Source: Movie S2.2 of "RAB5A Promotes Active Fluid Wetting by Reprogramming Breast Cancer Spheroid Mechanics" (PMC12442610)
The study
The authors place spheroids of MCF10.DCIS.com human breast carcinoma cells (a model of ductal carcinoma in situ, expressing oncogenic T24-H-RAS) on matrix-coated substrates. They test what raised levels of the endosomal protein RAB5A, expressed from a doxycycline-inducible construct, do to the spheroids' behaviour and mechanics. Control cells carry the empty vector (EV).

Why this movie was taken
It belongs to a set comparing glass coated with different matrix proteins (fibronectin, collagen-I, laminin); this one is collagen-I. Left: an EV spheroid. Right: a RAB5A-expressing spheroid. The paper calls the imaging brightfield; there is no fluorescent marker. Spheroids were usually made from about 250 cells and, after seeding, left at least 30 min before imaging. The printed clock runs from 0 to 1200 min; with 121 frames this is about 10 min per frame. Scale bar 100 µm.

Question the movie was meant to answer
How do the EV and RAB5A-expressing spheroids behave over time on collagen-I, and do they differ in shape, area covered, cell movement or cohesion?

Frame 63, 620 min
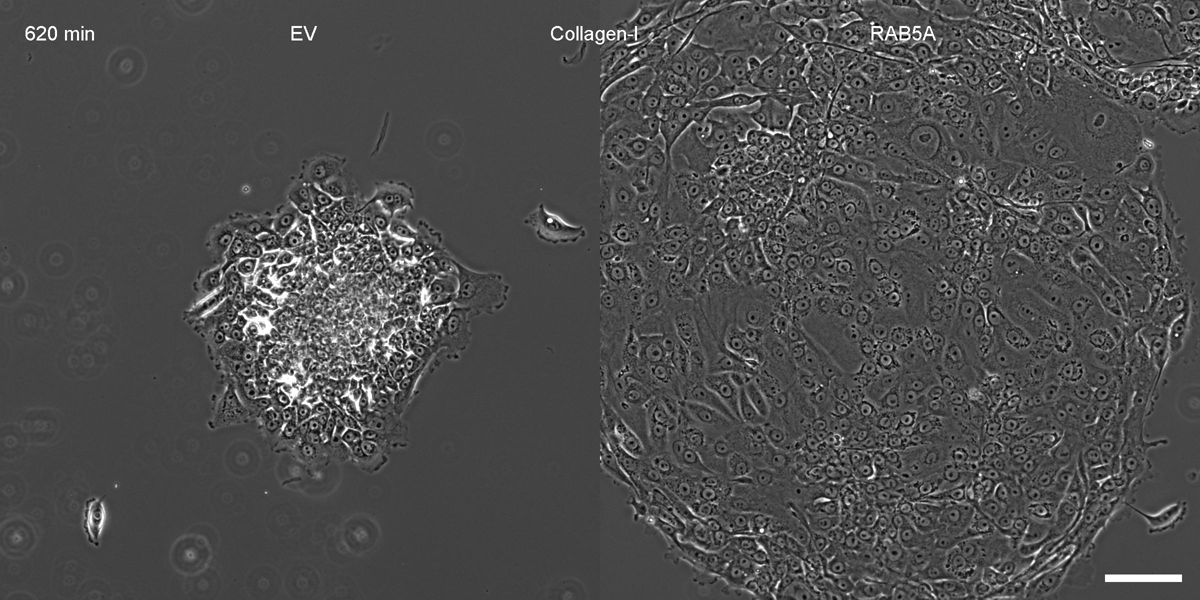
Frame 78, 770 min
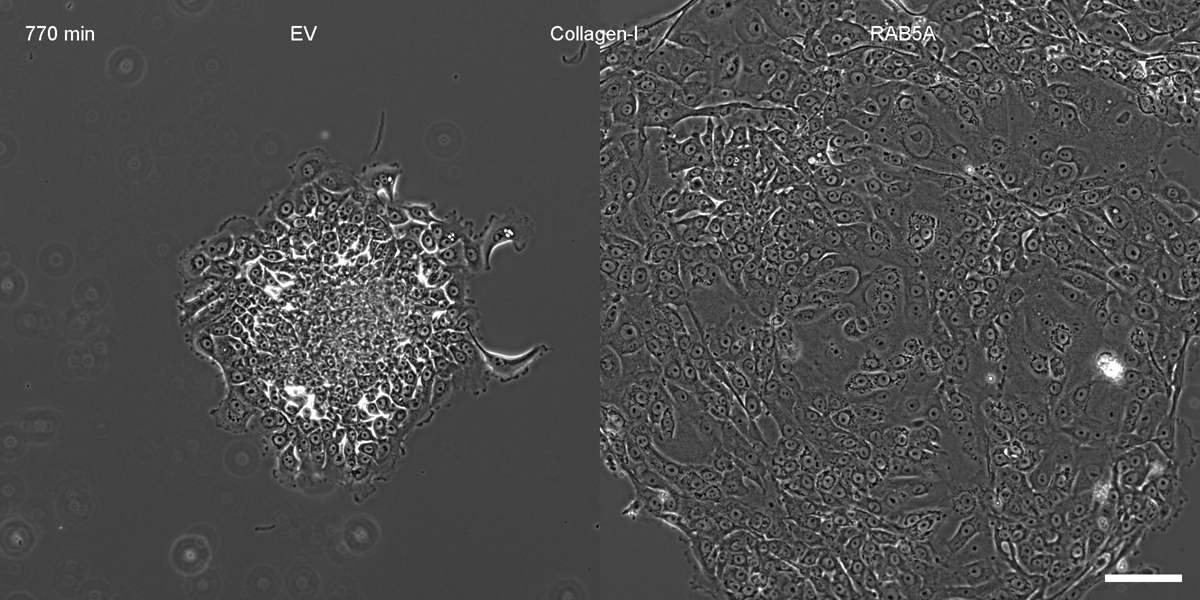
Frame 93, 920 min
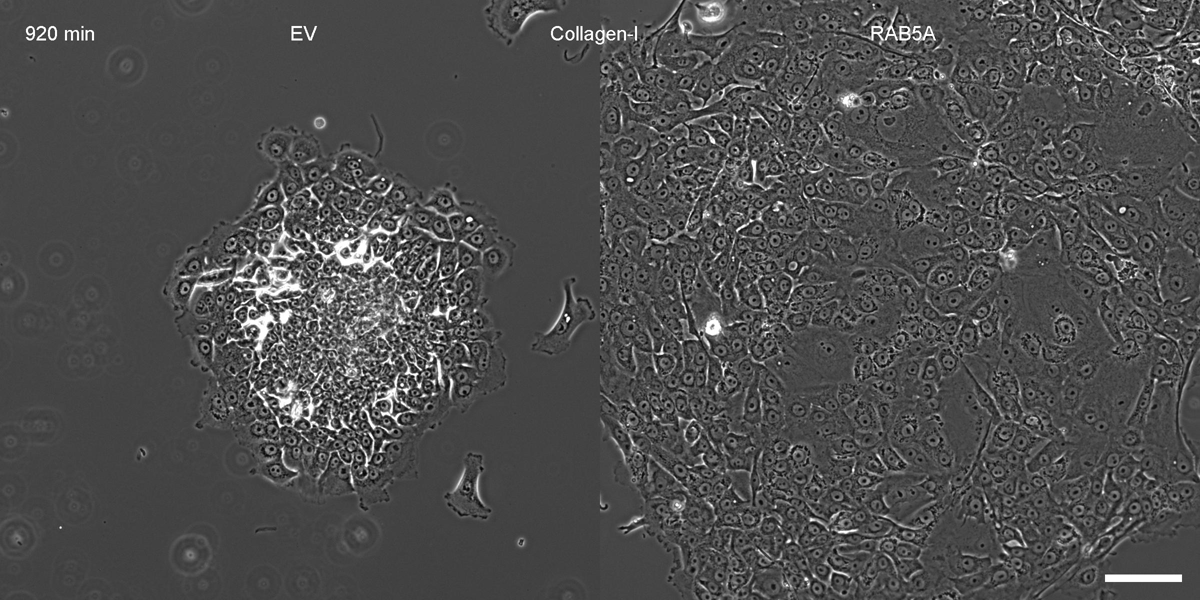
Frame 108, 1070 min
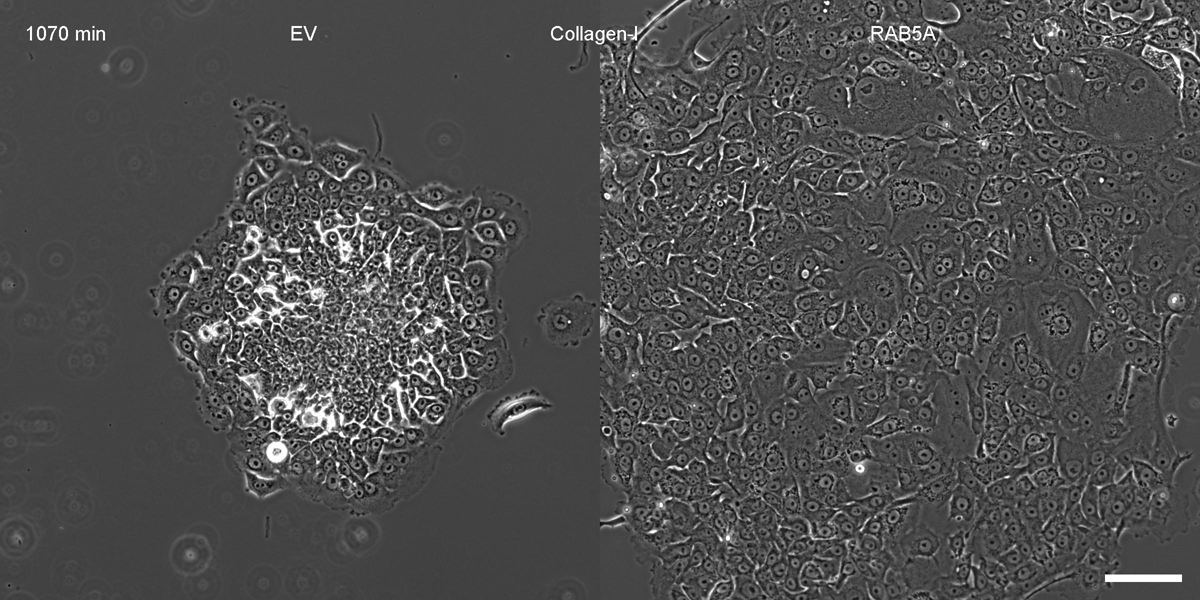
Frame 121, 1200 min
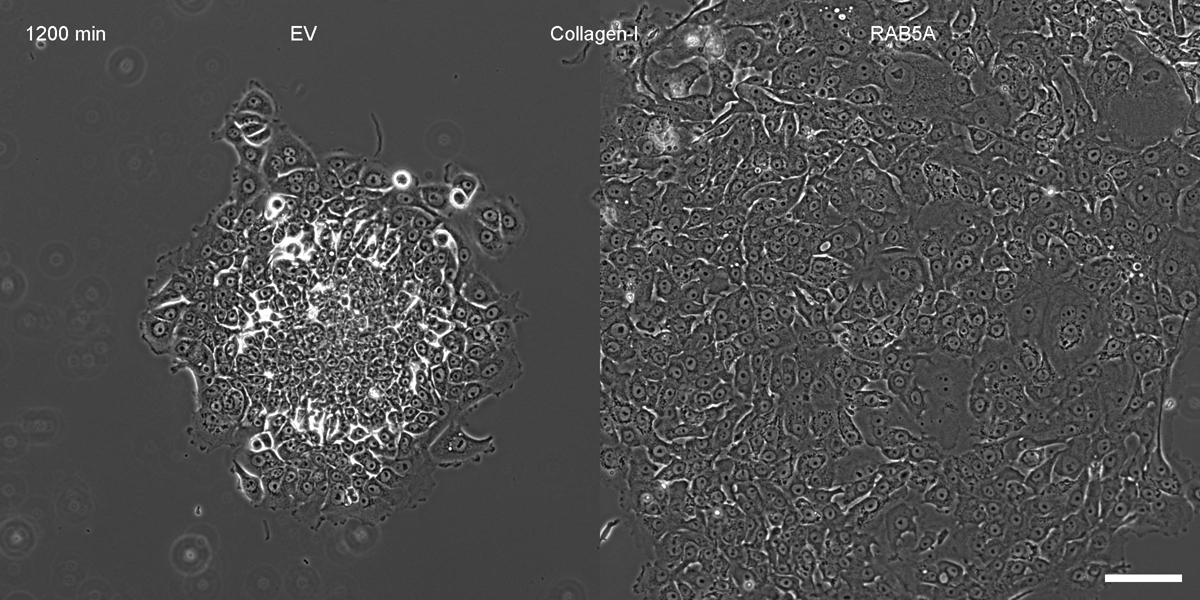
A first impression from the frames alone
EV rim cells enter mitosis in a late cluster. Seen: few EV divisions are recognisable in the first 1000 min, whereas between about 1090 and 1200 min several rim cells round and some split, with several rounded cells present together at 1160-1200 min. Known: release from crowding and gain of spread area can promote cell-cycle entry, with mitosis many hours later. Inference: cells that spread at the rim around mid-movie may have re-entered the cycle together, linking slow unjamming to proliferation. Divisions hidden in the thick core would be missed, so the change in rate applies only to visible cells.

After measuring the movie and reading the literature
Control spheroid's rim cells divide in late cluster
In a control breast-tumour spheroid filmed for 20 hours on collagen, seven of the nine visible cell divisions I could count began in the last three hours or so; why, and whether this is general, remains untested.

What is missing comes first: no cell-cycle marker, no count of rim cells, and no way here to separate spreading from medium change. The cause is therefore untested.

What is seen is a late cluster of dividing cells in one control spheroid on collagen. Before frame 100 there is one clear rim division (frames 45-50), one inner-rim doublet (79-82) and one doubtful rounded cell. From frame 106, seven cells divide and several more round up, three still round at the end. Daughters pair and re-flatten, so this is mitosis, not death. Passing debris was dropped, and the film has no splice or focus jump. A ring detector found one early and six late tracks, though only five of the nine hand-counted divisions.

The visible skirt doubles between frames 61 and 121. Scaled to its area, 2.7 of nine divisions should start in the last 20 frames; seven do (scan-corrected p=0.047). Including roundings it is 11 of 14 (p=0.009). Under the harshest scaling neither is significant (0.17 and 0.054). Two of the seven are weaker, one lying over the core and one without clearly separate daughters.

Repetition is modest. All three other films opened show late divisions in the control, but only one was counted. There, 7 of 12 onsets are late (scan p=0.29), and only 3 of 8 actual splits, close to expectation. Another has an earlier burst at frames 44-54. A quiet 1000 minutes followed by a wave is not general.

Three causes remain open: a clock set by fresh EGF medium at harvest, more rim cells coming into view, and the first reader's release from crowding. The laminin spheroid, which spreads late but still divides late, only weakly favours the clock, since a late skirt shows few cells earlier. RAB5A sheets are flat by about 8 h without an obvious wave, which speaks against both the clock and simple spreading.

The paper reports no proliferation; Figure 2, which shows this experiment, plots movement only. Edge-favoured division many hours after release is established in expanding MDCK sheets, so this is a new case of a known kind. One lead remains: 0 of 26 checked RAB5A tracks split, while earlier work says RAB5A relieves proliferation arrest. Limited detection and incomplete counting leave it only a lead.

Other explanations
1. MORE RIM CELLS IN VIEW at a steady per-cell rate. About 30%. For: skirt doubles from f61 to f121; divisions under the bright core are hidden; footprint-squared scaling removes significance (scan p=0.17); S2.1 splits are not in excess. Against: rate ratio on collagen stays 5.8-9 under every exposure tried.
2. SPREADING OR UNCROWDING DRIVES RE-ENTRY (first reader). About 20%. For: dividing cells are mostly in the thin skirt; edge cycling is known in expanding sheets. Against: RAB5A sheets are flat by about 8 h without an obvious earlier wave, though RAB5A changes other things too. Not directly tested.
3. CHANCE in one spheroid. About 8%. Scan p 0.006-0.17 on collagen, 0.28-0.59 on fibronectin.
4. DEATH OR EXTRUSION. Under 2%. Daughters pair and re-flatten (f49-54, f118-121); dead-looking balls in S2.1 were excluded.

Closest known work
NEAREST, opened in passages: PMC7498264 (Heinrich 2020, eLife). Expanding MDCK sheets with FUCCI show a division pulse on release, then after about 12 h a boundary zone of rapidly cycling cells. Same: edge-favoured division many hours after release. Different: 2D, already cycling, marker-based. Left as new: only that a late cluster is visible in one wetting DCIS control spheroid. It cites Beaune 2014 for cell-cycle arrest in spreading 3D aggregates (not opened).
PMC13494834 (Engström 2026), opened in passages: confinement pressure gates cycling in released monolayers.
PMC10156599 (Frittoli 2022), opened in passages: states RAB5A overcomes proliferation arrest in dense epithelia, citing Palamidessi 2019 (not opened).
PMC3848935 and PMC11908352: title and abstract opening only.

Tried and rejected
A full-resolution ring detector on all panels gave no output; a half-resolution version ran. RAB5A hits checked were floaters, edge cells or persistent balls. Laminin EV early hits lie on the core halo and were not used, so laminin has no usable automatic count. Ring-like nucleus at f83-89 (376,190) rejected as a division. Strips at wrong coordinates in a check were redone in a check. The laminin timing argument was first weighed too heavily and is now marked weak. Searches found no mitotic count in a wetting spheroid.

